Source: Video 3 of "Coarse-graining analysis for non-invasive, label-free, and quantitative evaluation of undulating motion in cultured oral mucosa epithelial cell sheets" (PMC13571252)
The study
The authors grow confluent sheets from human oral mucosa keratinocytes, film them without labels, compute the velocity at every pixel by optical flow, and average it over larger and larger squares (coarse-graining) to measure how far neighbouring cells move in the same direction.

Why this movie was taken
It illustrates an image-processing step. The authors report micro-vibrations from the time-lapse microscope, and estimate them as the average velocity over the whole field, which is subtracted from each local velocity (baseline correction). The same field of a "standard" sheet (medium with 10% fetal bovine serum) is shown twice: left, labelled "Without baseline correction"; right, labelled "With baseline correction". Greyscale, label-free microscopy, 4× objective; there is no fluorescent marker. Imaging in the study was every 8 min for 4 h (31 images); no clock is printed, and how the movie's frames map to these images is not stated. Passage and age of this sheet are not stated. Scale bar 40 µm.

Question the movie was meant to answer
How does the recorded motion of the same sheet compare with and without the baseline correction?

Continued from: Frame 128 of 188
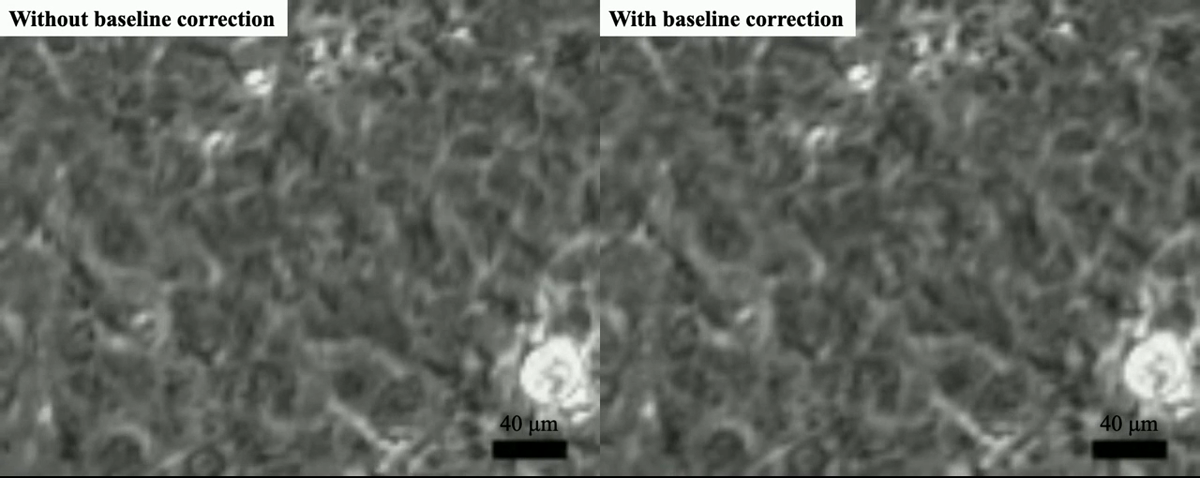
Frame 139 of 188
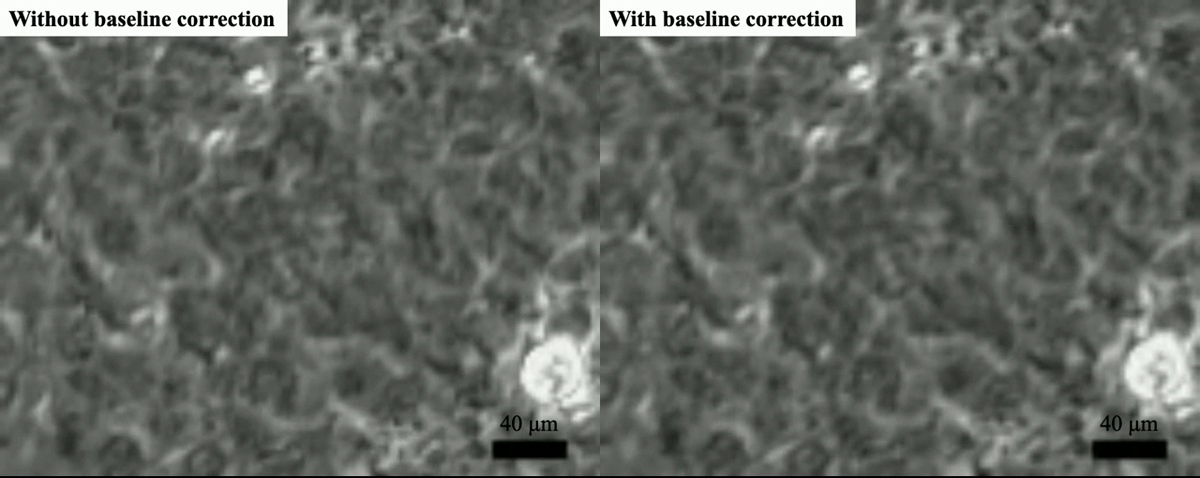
The keratinocytes flatten or withdraw some raised margins while keeping their places, in two steps with stillness between them, probably 16 minutes. Left of the scale bar, the lower end of the oblique ridge first breaks up into a forked, speckled foot; the ridge then narrows and dims, leaving roughly 30 µm of its upper part. The site has now gone from lacy patch to smooth ridge and back more than once. Repeated assembly and collapse of actin-supported folds would explain this better than progressive break-up of a cell, although overlapping margins at changing heights could look similar.

Above the rounded body, the V-shaped border stays at its site but its arms become fainter in the second step. Toward the lower left, the arched rim around the dark-centred cell shortens slightly but stays bright, so the dimming is not general.

Uncorrected, the sheet shifts about 0.8 µm in the first step, back against the movement of the previous interval; corrected, almost none remains. A second reversal of this kind again favours stage vibration over steady drift.

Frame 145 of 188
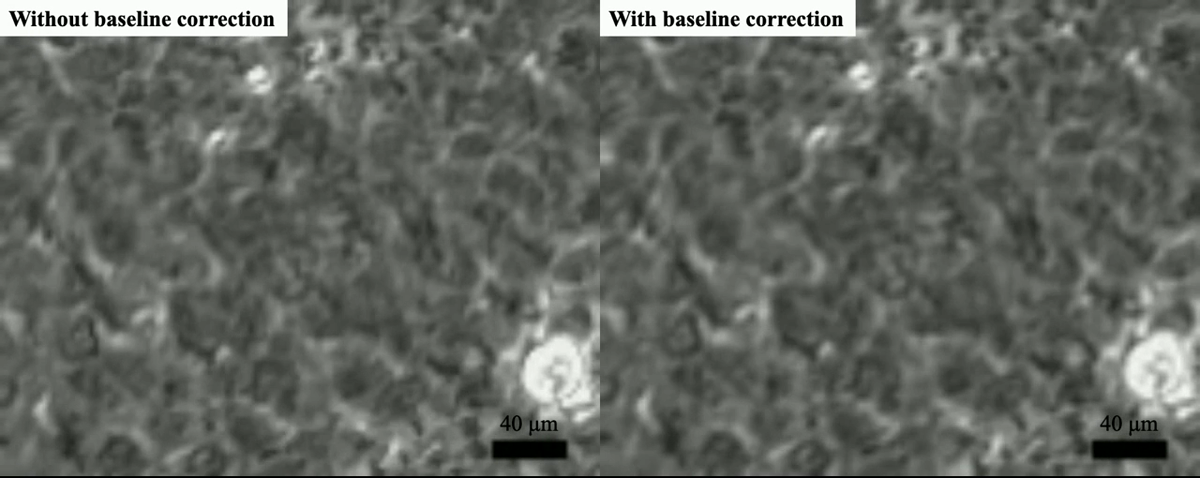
The keratinocytes keep their places while some margins sink and others sharpen, in a single step at the end of the interval, so this is probably 8 minutes. Left of the scale bar, most of the remaining oblique ridge fades into diffuse texture, but a compact, upright bright spot about 12 µm long stands at its lower end. The ruffle has probably flattened along most of its length while one small fold stays raised.

Just below and left of the long cleft, a broken dark line closes again into an angular outline about 18 by 24 µm. Much the same outline was already visible at this site several images ago, so a small cell between its neighbours, or a nucleus coming into clearer view, fits better than a newly formed vacuole. The short upright border below it brightens, and polygonal outlines at upper right become clearer. With gains and losses in one step, uniform defocus alone is unlikely, though a refresh in the video's compression could add some sharpening.

The rounded body barely moves; shared drift is about half a micrometre uncorrected and less when corrected.

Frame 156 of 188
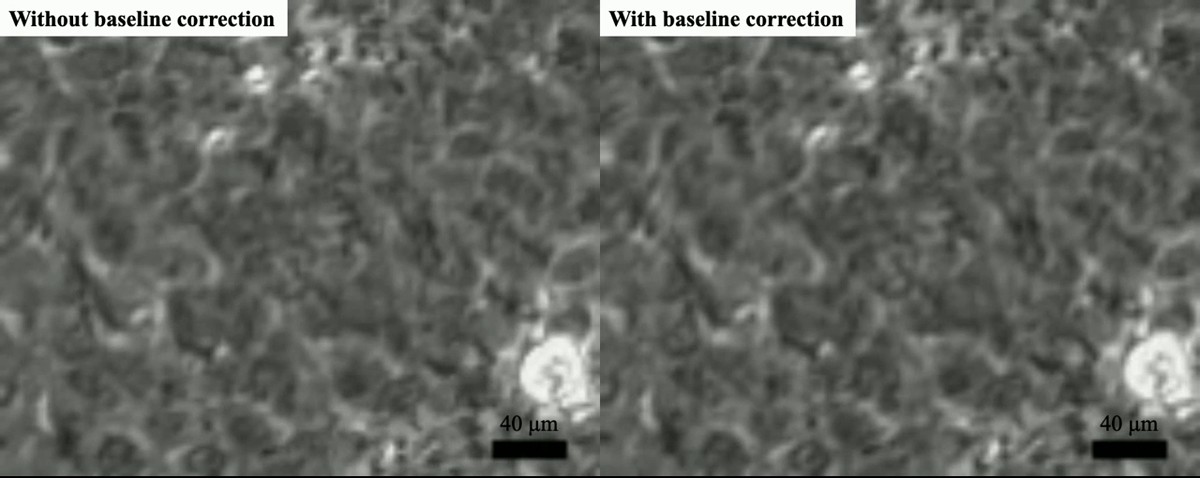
The keratinocytes show little rearrangement, but the sheet as a whole makes a small shared displacement in one step, probably a single 8-minute interval. Uncorrected, the rounded body and the small bright body near the top centre both shift about 0.8 µm in the same direction, as does the field; corrected, they hardly move. Such uniform motion of widely separated objects fits stage vibration better than cell crawling, although a slight drift of the whole sheet would look the same and would also be subtracted. The step is no larger than several earlier ones.

The angular outline below the long cleft becomes paler, but it can still be traced in both panels, most clearly after correction. That fits a lasting small cell or nucleus whose edges change contrast better than a brief fold. The rounded body keeps its curled internal pattern in the corrected panel; the finer speckles that soften uncorrected do so as it shifts, so they need not mean its contents moved. Left of the scale bar, the compact bright spot persists with faint texture beside it, so the ruffle site is not entirely flat.

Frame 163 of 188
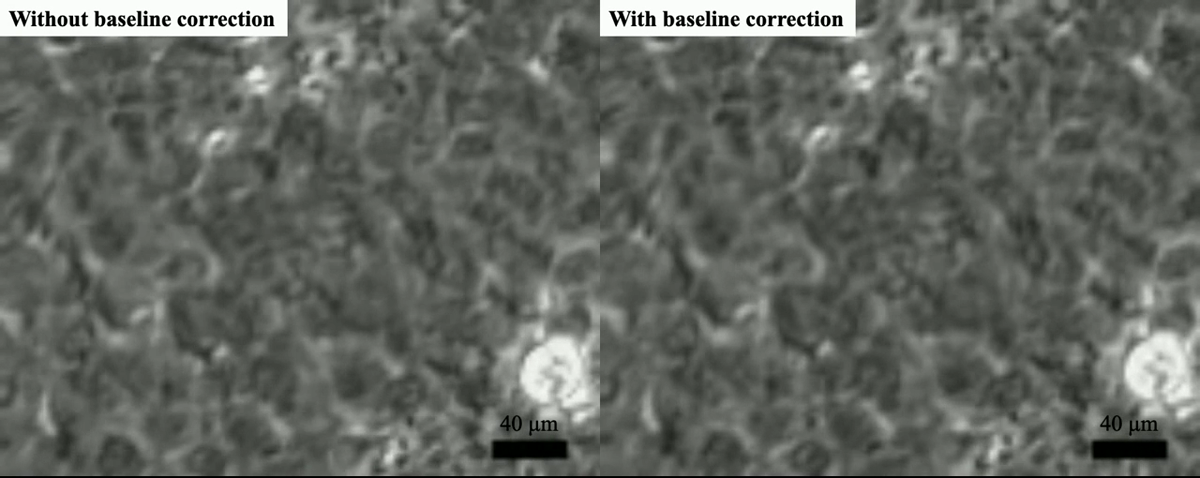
The keratinocytes hold their places through two steps of local remodelling, between frames 156 and 157 and again between 162 and 163, so this is probably 16 minutes. The long cleft at left does not close. Corrected, its longest dark stretch grows slightly, from about 17 to 24 µm, while a thin bright strand crosses its middle; a margin reaching over a persistent groove between neighbours would look like this.

At upper right, two small bright spots merge into one compact bar, and the granular cluster near the top centre takes on a clearer hooked outline. Other borders hardly change, which argues against uniform defocus, though cells at different heights could respond differently. The angular outline below the cleft remains traceable.

The rounded body keeps its curled internal pattern when corrected, so there is little sign that its contents are being rearranged. Uncorrected, the sheet shifts about 0.35 µm in the first step and then about 0.8 µm in the second, back against the previous interval's displacement; corrected, little remains. That reversal fits intermittent vibration better than steady sheet drift.

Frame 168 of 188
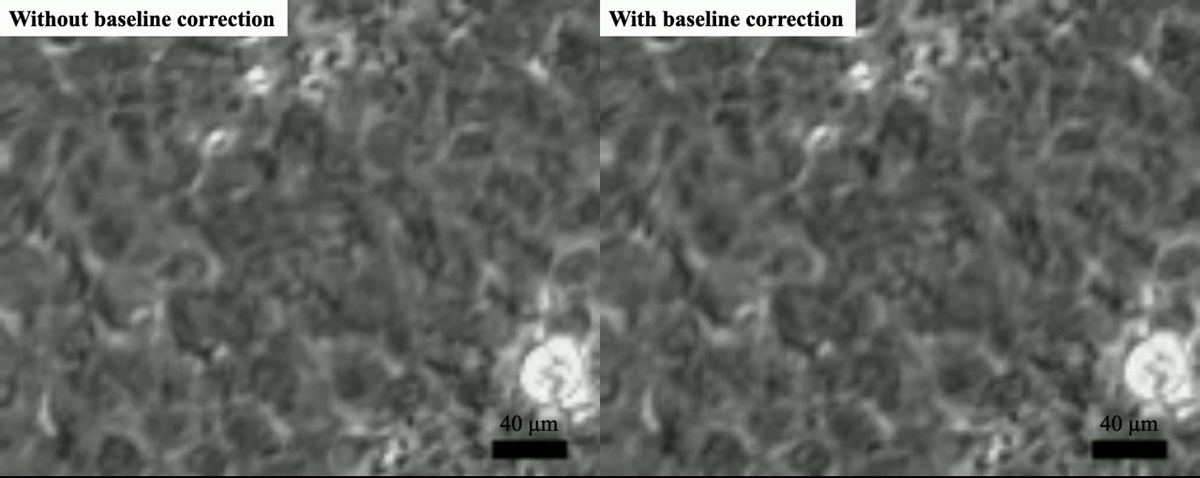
The keratinocytes show no visible change here. The cleft at left with its thin bright strand, the V-shaped border above the rounded body, the internal pattern of that body and the bright spot left of the scale bar all stay the same in both panels. These six frames are probably a single recorded image held on screen, as in the earlier hold, so they cannot show whether the cells paused. Ruffling, actomyosin tension and junction turnover probably continued unseen.

The hold also adds no evidence on whether the small shared displacements just before it were stage vibration or sheet drift. With no new motion recorded, the correction has nothing to remove, and only the next image can show whether the ruffle site rebuilds.

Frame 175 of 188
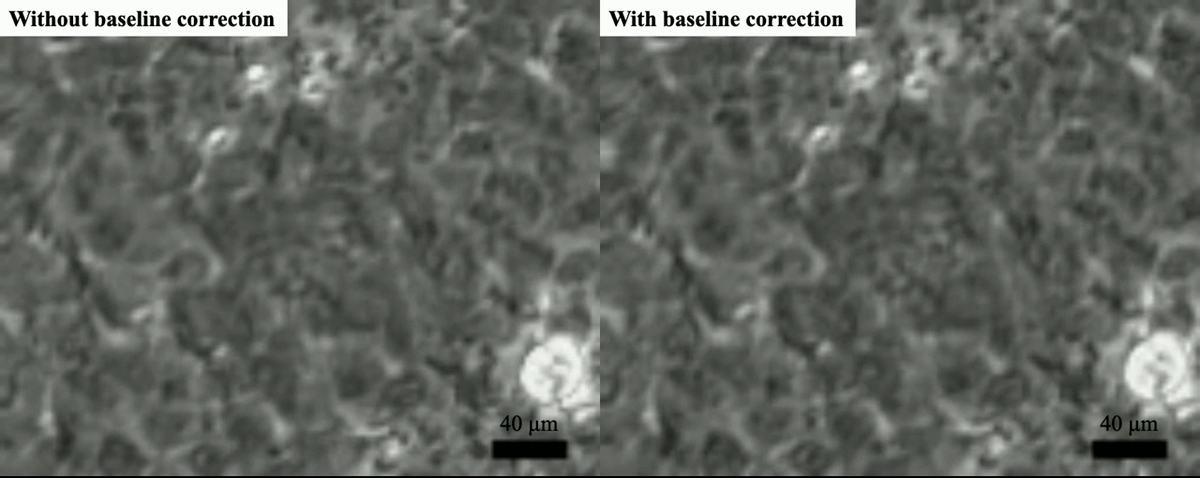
The keratinocytes stay in place and reshape their surfaces in two steps, between frames 168 and 169 and again between 174 and 175, so this is probably 16 minutes. The dark arch below the granular cluster thins slightly, perhaps as that cell flattens or its neighbours spread over it. The dark cells near the centre and left of the rounded body keep their darkness, and contrast across the field falls by only about 1-2%, so there is no widespread fading to explain by focus.

The long cleft at left keeps its length, still crossed by a thin strand. Left of the scale bar, a thin, nearly horizontal bright edge grows beside the compact bright spot, and the spot becomes rounder in the second step. This is consistent with a ruffle rebuilding from a small remaining fold, although a rounding cell fragment could look similar.

Uncorrected, the field shifts about 0.7 µm in the first step, opposite to the shift before it, and about 0.9 µm in the second; corrected, about 0.2 µm or less remains. The rounded body keeps its internal pattern, so the correction removes shared movement and leaves the local changes intact.

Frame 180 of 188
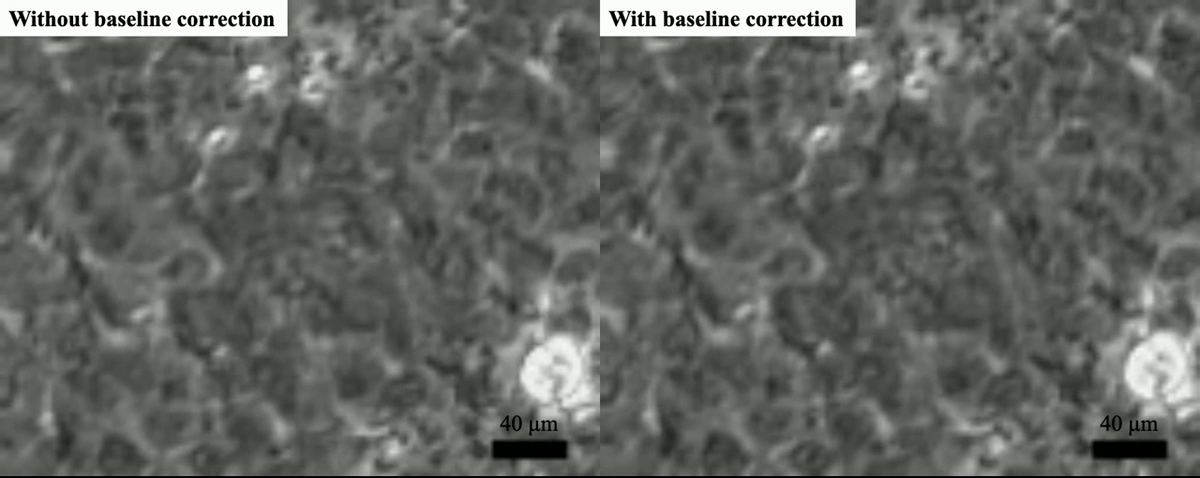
The keratinocytes show no visible change here: the cleft at left, the dark cell bodies near the centre, the bright spot and thin edge left of the scale bar and the internal pattern of the rounded body all stay the same in both panels. These six frames are probably one recorded image held on screen, as in the earlier holds, so they do not show that the cells paused. Actin assembly, actomyosin tension and junction turnover probably continued between images.

The hold therefore adds no support to the reading that the ruffle is rebuilding, because its new edge still rests on the two images just before. With no displacement recorded, the correction has nothing to remove.

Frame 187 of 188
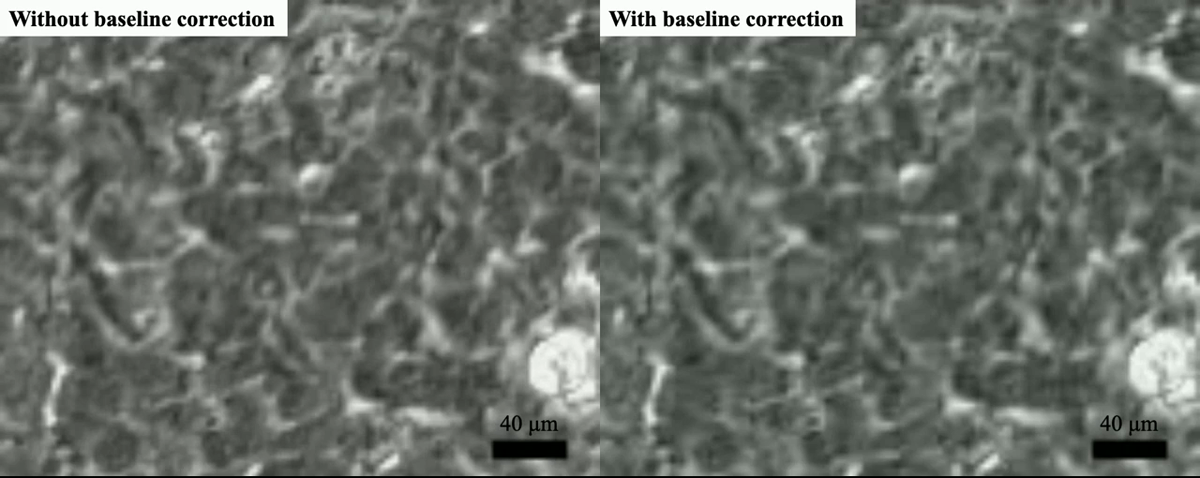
The keratinocytes did not undergo this change. A last small update of local margins comes at frame 181; then, between frames 186 and 187, nearly every border is replaced at once. The bright upright margin at lower left, the small bright body near the upper centre and the short segments left of the scale bar, all lost early on, return together. The new view is almost identical to the first one, and 31 images at about six frames each end at frame 186, so the movie has looped back to its start.

The jump therefore compares the sheet at its end and start, probably 4 hours apart. The long cleft and the rounded body are recognisable at both times, the body only about 4 µm apart uncorrected and 2 µm corrected, so the crowded cells kept much of their layout while their margins were extensively redrawn. Borders were brighter and crisper at the start, but most of that contrast was lost in about the first 50 minutes and then it held steady. That fits a focus that settled early, or cells that flattened early, better than slow drift over the whole movie. Both panels show this, so baseline correction cannot explain it.

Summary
Human oral keratinocytes in this confluent sheet probably grip the substrate through integrins and pass actomyosin tension through cadherin and desmosomal junctions, as known from other keratinocyte sheets. Crowding then limits travel, while margins remain free to reshape. No marker here tests these molecules.

Times assume 31 images 8 minutes apart, each held about six frames. From 0 to about 30 minutes (frames 1-26), many bright borders faded or re-formed; contrast fell about 30% across the field in the first 50 minutes and then held steady, so early focus settling or flattening contributed. From about 30 to 180 minutes, a ridge left of the scale bar repeatedly folded, fragmented and rebuilt (frames 50-139), probably as a ruffling margin; it then shrank to a bright spot that began to regain an edge (frames 145-180). A straight border above the rounded body was complete by about 150 minutes (frame 116) and mostly gone by about 165 (frame 128). Clear neighbour exchange was never seen. The jump at frame 187 is the movie looping.

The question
The movie answers well for displacement. Without correction the whole field shifts at almost every image, by a median of about 0.5 µm, about 2 µm at the first step and 0.8-1.1 µm at several later ones. With correction these shifts fall to about 0.1-0.2 µm. The typical apparent displacement per image drops from about 0.8 to 0.5 µm; what remains is local and similar in both panels. The shared shifts often reverse, as near frames 97 and 104, 128 and 134, and 151 and 163. Their path totals about 17 µm but their net is only 1-3 µm over 4 hours. That fits stage vibration better than sheet drift, although no fixed reference proves it. The movie shows no velocity fields, so it cannot show how correction changes the measured coordination.

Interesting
1. This field hardly migrates, although it is labelled standard. In the study's Video 1, patches of the standard sheet stream about 8 µm per image in steady directions, while the substandard sheet shifts only about 0.3 µm. Here local motion is about 0.5 µm. This small field may be locally jammed or differ in age; confluent human keratinocyte sheets without serum restimulation can show modest, uncoordinated motion [PMC6131553]. In Video 1 the standard sheet's field average is itself persistent, about 5 µm per image, so subtracting it could remove genuine migration. Confidence is high for the contrast, low for its cause. Fixed beads on the dish would separate vibration from migration.

2. Margins changed much more than cells travelled: the ridge rebuilt repeatedly at one site (frames 20-180) and a border appeared and vanished within a few images (frames 104-128). Margins may be ruffling or sliding over neighbours, and optical flow could misread such appearance changes as movement. Dynamic, Arp2/3-dependent folds are known at junctions of another epithelium, though far smaller than this ridge [PMC10173786]. Confidence is moderate. Mosaic LifeAct with labelled E-cadherin, confocal z-stacks every 10-30 seconds and Arp2/3 inhibition would test this, and nuclear tracking would check the flow velocities.

3. The bright rounded body kept its curled internal pattern for about 4 hours and moved only about 2 µm relative to the corrected field (frames 1-186). That stability suggests a dead cell or clump stuck to the sheet more than one actively blebbing. Confidence is low. Annexin V, a caspase-3 reporter and a nuclear dye would identify it, and gentle washing would test its attachment.

